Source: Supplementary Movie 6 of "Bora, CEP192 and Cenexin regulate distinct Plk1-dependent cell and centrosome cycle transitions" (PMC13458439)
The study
The authors ask how three Plk1 activators (Bora, Cep192 and Cenexin) contribute to Plk1 activity in different places and cell-cycle stages of human hTERT-RPE1 cells, using depletion, inhibitors, activity sensors and live imaging.

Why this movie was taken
It belongs to a set of photobleaching (FRAP) recordings of Plk1 at centrosomes. Plk1 is tagged with EGFP at its own gene (green, shows where Plk1 is). The cell was treated with the Plk1 inhibitor BI2536; a separate recording is the DMSO control. Cells in G2 were chosen by their two separate centrosomal spots. A 2 x 2 µm square around the centrosomes was bleached with full 488-nm laser power, then imaged at low power for about 3 min. Single panel. The printed clock, read as min:s, runs from 00:00 to 03:08, about 4 s per frame over 48 frames; the written description says 5 s, so the exact interval is unsure. Scale bar 5 µm.

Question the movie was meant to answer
When Plk1 is inhibited, what happens to the Plk1-EGFP signal in the bleached area over time, how fast, and how far?

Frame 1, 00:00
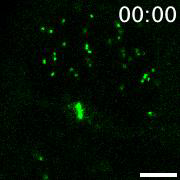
Plk1 is a kinase that drives the G2-to-mitosis transition. Its polo-box domain docks on phosphorylated scaffold proteins, while its kinase domain phosphorylates targets nearby. From other work, Plk1 gathers in G2 on the maturing centrosomes, where it promotes recruitment of pericentriolar material, and on kinetochores, and it normally exchanges between these sites and a soluble pool. BI2536 blocks the ATP pocket but leaves the polo-box domain free to bind, so this cell can show whether Plk1's own activity affects how long it stays docked.

Here Plk1-EGFP is strongly concentrated at the centrosomes, which form two abutting bright lobes spanning roughly 2 µm, so inhibited Plk1 still occupies them. Dimmer puncta, several of them paired, are scattered over a region above and beside the centrosomes. They are probably kinetochores within the nucleus, with some pairs being sisters, which fits G2, although no DNA or kinetochore marker confirms it. The diffuse pool looks faint at this display contrast.

The centrosomes are still bright, so this appears to be the state before bleaching. Bleaching will destroy EGFP fluorescence there without removing the protein, so any return of signal will mainly report unbleached Plk1 arriving and replacing bleached molecules. The unbleached puncta offer a rough internal reference.

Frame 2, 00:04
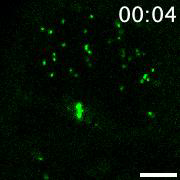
Plk1-EGFP stays at its docking sites: the centrosomal pair is about as bright as four seconds earlier, so the bleach has not yet reached it and this is a second baseline. A steady signal does not mean the molecules are fixed, because binding and release in balance would look the same, and only bleaching can separate the two.

The two centrosomal lobes now line up more upright and look more merged. That is probably a small shift of the pair, perhaps from microtubule forces or a slight change in focus, and it is too small to call separation. The probable kinetochore puncta keep their spacing and pairing almost unchanged, as expected if they sit on chromatin that moves little on this timescale, and their rough constancy suggests that low-power imaging costs little fluorescence per frame.

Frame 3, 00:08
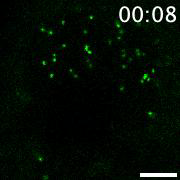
The bleach has now hit: the centrosomal Plk1-EGFP, the brightest signal in the cell four seconds ago, has fallen to background. The inhibited kinase has almost certainly not left. Its EGFP has been destroyed by the laser, and the dark molecules should still be docked on the pericentriolar scaffold. Focus loss is an unlikely cause, because the probable kinetochore puncta just above keep their positions, pairing and roughly their brightness, so they still serve as a reference.

The faint haze around the centrosomes has darkened too, over an area wider than the 2 µm square. Soluble Plk1 passing through the beam was probably bleached and then spread, with some stray laser light adding to the loss.

No centrosomal signal is visible yet, so recovery starts from nearly zero, and little unbleached Plk1 has bound in the few seconds at most since the bleach. Any refilling will require dark molecules to release their sites or unoccupied sites to be available.

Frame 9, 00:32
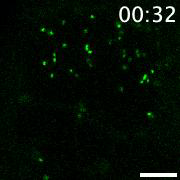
Unbleached Plk1-EGFP is now returning to the centrosomes, so the inhibited kinase still exchanges there. A barely detectable haze appears at the bleached site about 8 to 12 s after the first bleached frame, and by 00:32 it has become two faint foci, stacked upright like the original lobes. That match suggests newly arrived molecules are docking on both centrosomes rather than just filling the surrounding cytoplasm.

Recovery is still small, about 15% of the pre-bleach signal, and the foci remain dimmer than the brighter probable kinetochore puncta. The haze within about 3 µm is also only near half its pre-bleach level, so a local shortage of fluorescent Plk1 is real and contributes to the delay. The docked signal lags well behind that haze, however, which suggests that dark Plk1 is also slow to release its polo-box docking sites. The puncta largely keep their brightness and arrangement, so refocusing is an unlikely source of the new signal. In the DMSO recording, the centrosomes had regained about three quarters of their signal by this time after the bleach. Exchange therefore looks much slower here, although one cell per condition cannot establish the effect of inhibition.

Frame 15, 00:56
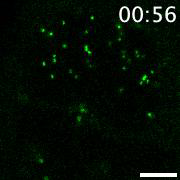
Inhibited Plk1 keeps exchanging at both centrosomes: unbleached Plk1-EGFP continues to accumulate, and by 00:56 the two foci are clearer than at 00:32, about as bright as middling probable kinetochore puncta. The rise is gradual through the whole interval, from about 15% to about a quarter of the pre-bleach level.

The haze around the centrosomes is still only about 60% of its pre-bleach level some 48 s after the first bleached frame, so the nearby pool of fluorescent Plk1 has not yet evened out and may be holding recovery back. The docked signal nevertheless remains far behind the haze, so slow release of dark molecules from their docking sites is probably a second limit. A cell-wide loss of fluorescent Plk1 could also cap the final level. The lower focus is compact, while the upper one has a more diffuse surround, perhaps Plk1 spread through pericentriolar material or a centrosome slightly out of focus.

The probable kinetochore puncta show no sustained fading, so imaging loss is small. Their steadiness cannot reveal their own exchange, because they were not bleached.

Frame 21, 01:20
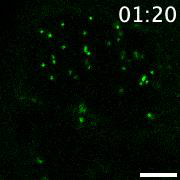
Inhibited Plk1 is still exchanging at the centrosomes, but the visible gain over these 24 s is small. The lower focus flickers and looks weak until about 01:08, then firms up from 01:12, and by 01:20 it is compact and somewhat brighter than at 00:56. The upper focus remains a diffuse patch with no clear net rise. About 72 s after the first bleached frame, both are still far below their pre-bleach level. Much of the docked Plk1 is therefore probably still the dark population, released slowly, though a smaller fluorescent pool after bleaching would also hold the signal down. Flicker prevents telling a slowing rise from a plateau.

The lower focus has shifted slightly against the probable kinetochore puncta and now sits a little farther from the upper patch. Microtubule forces could move it, but a focus change or the patch's vague outline could also explain this, so it is not evidence of centrosome separation. The puncta keep their brightness and grouping, arguing against substantial imaging loss.

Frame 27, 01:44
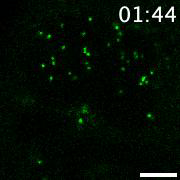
Exchange of inhibited Plk1 at the centrosomes now yields little visible net gain. From 01:20 to 01:44 the lower focus stays compact and is at most slightly brighter, while the upper remains a dim, diffuse patch. About 96 s after the first bleached frame, both are still far below their pre-bleach level. Because the earlier rise was clearer, recovery is probably slowing. Bleached Plk1 that is still docked, or releases only very slowly, would explain this, but so would a smaller fluorescent pool. A flat signal would not mean that exchange has stopped, since bright and dark molecules can keep swapping without net gain.

The upper patch's brightest part sits slightly to one side from about 01:32, tilting the pair, while the lower focus largely follows the small common drift of the probable kinetochore puncta. Microtubule forces might move that centrosome, but uneven refilling or a focus change could look the same. The puncta show no general fading, so imaging loss is unlikely to be masking a large recovery.

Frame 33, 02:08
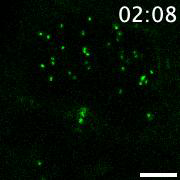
Plk1-EGFP signal climbs again at the upper centrosome, about two minutes after the first bleached frame. Its diffuse patch becomes brighter and more concentrated from about 01:56 and stays so through 02:08, while the lower focus changes little. Together the pair has gone from roughly 30% to somewhat under half of its pre-bleach level. Simple exchange should slow steadily as dark molecules are replaced, so a renewed rise after almost a minute of little gain suggests that something besides release of dark Plk1 is contributing.

The upper centrosome's bright part has also moved toward the lower one, closing the spacing from about 1.5 to 1.0 µm and nearly touching it by 02:08. The centrosome may have moved, or tilted into better focus, and either could sharpen its signal without any new binding. The probable kinetochore puncta show no matching brightening, which argues against refocusing of the whole cell but not against axial movement of one centrosome. Continued exchange may still add to the rise, and the closer spacing gives no sign of centrosome separation.

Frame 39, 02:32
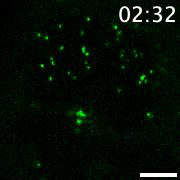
Centrosomal Plk1-EGFP signal is now rising quickly, to roughly two thirds of its pre-bleach level about 144 s after the first bleached frame. The upper centrosome's signal flickers until about 02:16, then from 02:20 becomes brighter and more concentrated, and by 02:32 it roughly matches the brightest probable kinetochore cluster. The lower focus gains less. The pair has gained more in these 24 s than in the whole minute before 01:56. A slow phase of exchange would not speed up in this way, so either fresh Plk1 is being recruited or, more likely, the centrosomes are moving into better focus while exchange continues.

The shape changes fit that view. The upper centrosome broadens sideways, with a shoulder from about 02:24, and a faint spot that was not seen before the bleach becomes clear about 1.3 µm beyond the lower focus, on the side away from the nucleus. It may be Plk1 on another pericentriolar structure coming into the focal plane. The probable kinetochore puncta do not brighten in parallel, so any axial movement is local. The near-contact at 02:08 has opened into a clearer gap without a real change in spacing, so the two centrosomes have not visibly begun to separate.

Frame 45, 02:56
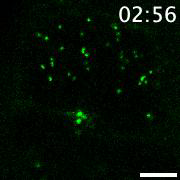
Both centrosomes now carry strong Plk1-EGFP signal, roughly three quarters or more of the pre-bleach level about 168 s after the first bleached frame. The lower focus becomes clearly fuller and brighter from about 02:44, while the upper one stays strong and by 02:56 has a compact core with a smaller lobe on the side facing its partner. Both match or exceed the brightest probable kinetochore cluster. The total climbs until about 02:44 to 02:48 and then levels off.

Unbleached Plk1 continuing to replace dark, docked molecules would raise both centrosomes, but so would the pair moving together into the focal plane, so the shared gain does not decide between them. One isolated nuclear punctum brightens from 02:36, and the faint spot beyond the lower focus persists, as expected if nearby structures are shifting axially. Most other puncta do not brighten, so the whole cell has not simply been refocused. The side lobe may be Plk1 unevenly distributed in pericentriolar material. The centrosomes stay about 1 µm apart, with no separation.

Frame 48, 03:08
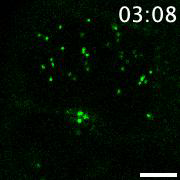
Inhibited Plk1 still occupies both centrosomes about 180 s after the first bleached frame, and these last 12 s add no clear gain in the two main foci. The side lobe partly merges with the upper focus at 03:00, then by 03:04 to 03:08 stands out as a third, dimmer focus. It lies beside the gap between the two main foci, so my assigning it to the upper centrosome is uncertain. It may be Plk1 on a separate patch of pericentriolar material or around a second centriole, previously hidden by the blur of the bright pair; three foci need not mean an extra centrosome.

The probable kinetochore puncta keep their arrangement with mostly minor flicker, so neither imaging loss nor refocusing of the whole cell explains the recovery. The signal returned in two steps: a slow rise to about a quarter in the first 48 s, little gain for nearly a minute, then a faster climb to roughly three quarters or more. The first step is the safer measure of exchange, because the second came with changes in centrosome shape and spacing. In the DMSO recording, most of the signal returned within about half a minute. Slower exchange under inhibition is therefore likely, but a half-time or immobile fraction from this cell would be unreliable.

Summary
Plk1 docks through its polo-box domain on centrosomal scaffolds and exchanges with a soluble pool; in fly embryos Polo turns over at centrosomes with a half-time of about 10 s (PMC9156973). BI2536 blocks its kinase activity but not the docking domain. At 00:00 and 00:04, inhibited Plk1-EGFP is concentrated at the two abutting centrosomes and more weakly at probable kinetochores. By 00:08 the bleach has destroyed the centrosomal fluorescence, presumably leaving dark Plk1 docked, and has dimmed the haze out to about 5 µm. Unbleached Plk1 then returns: a haze appears at about 00:16 to 00:20, two faint foci by 00:32, and about a quarter of the pre-bleach signal by 00:56. There is little net gain until about 01:50. The signal then climbs faster, first at the upper centrosome and then at both, to roughly three quarters or more of pre-bleach by about 02:48, where it levels off. The early recovery over tens of seconds is far slower than free diffusion and lags behind the refilling haze, which suggests that release of docked Plk1 is slow. The late climb comes with changes in centrosome shape and spacing, so it may partly be movement into focus. The nuclear puncta mostly persist with little fading, and the centrosomes do not separate.

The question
The movie answers it partly. Plk1-EGFP returns to the bleached centrosomes under inhibition, so at least some of the inhibited kinase exchanges (compare 00:08, 00:32, 01:20, 02:32 and 03:08). The return is slow: about 15% at 00:32, about a quarter at 00:56, still about 30% at 01:44, and half only at about 02:10 to 02:20. In the DMSO recording, the centrosomes regain about two thirds within 8 s and about three quarters to nine tenths within half a minute. Inhibited Plk1 therefore appears to exchange much more slowly, but this compares one cell per condition, with displayed brightness partly clipped in both. How far recovery goes is uncertain, because the renewed climb after 01:50 is not what simple exchange predicts. A depleted nearby pool also delays the first minute. Half-time and immobile fraction need corrected curves from many cells, with focus controlled.

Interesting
First, recovery has two steps, with little gain between about 00:56 and 01:50 and then a faster rise. I am fairly sure of the pattern, but not of its cause: axial movement of the pair, new Plk1 recruitment, or both. The spacing narrowing from about 1.5 to 1.0 µm and the absence of matching brightening in most nuclear puncta favour local movement. The two centrosomes also refill differently, the lower forming a compact focus early and the upper staying diffuse. Volumetric FRAP with a centriole marker would test both.

Second, a third focus appears beside the pair, as a shoulder from about 02:24 and distinct at 03:04 to 03:08, and a fainter spot lies about 1.3 µm beyond the lower focus late in the movie. I am fairly sure they are there, but not what they are: patches of pericentriolar material, Plk1 around other centrioles, or structures entering focus. Co-imaging centrin and pericentrin at super-resolution would distinguish these.

Third, paired nuclear puncta keep Plk1 throughout, so inhibition does not visibly clear it from these sites within three minutes. They are probably kinetochores, with moderate confidence. Their steady brightness could hide rapid exchange or stable binding. A CENP-A marker would identify them, and bleaching single puncta with and without BI2536 would measure their turnover.

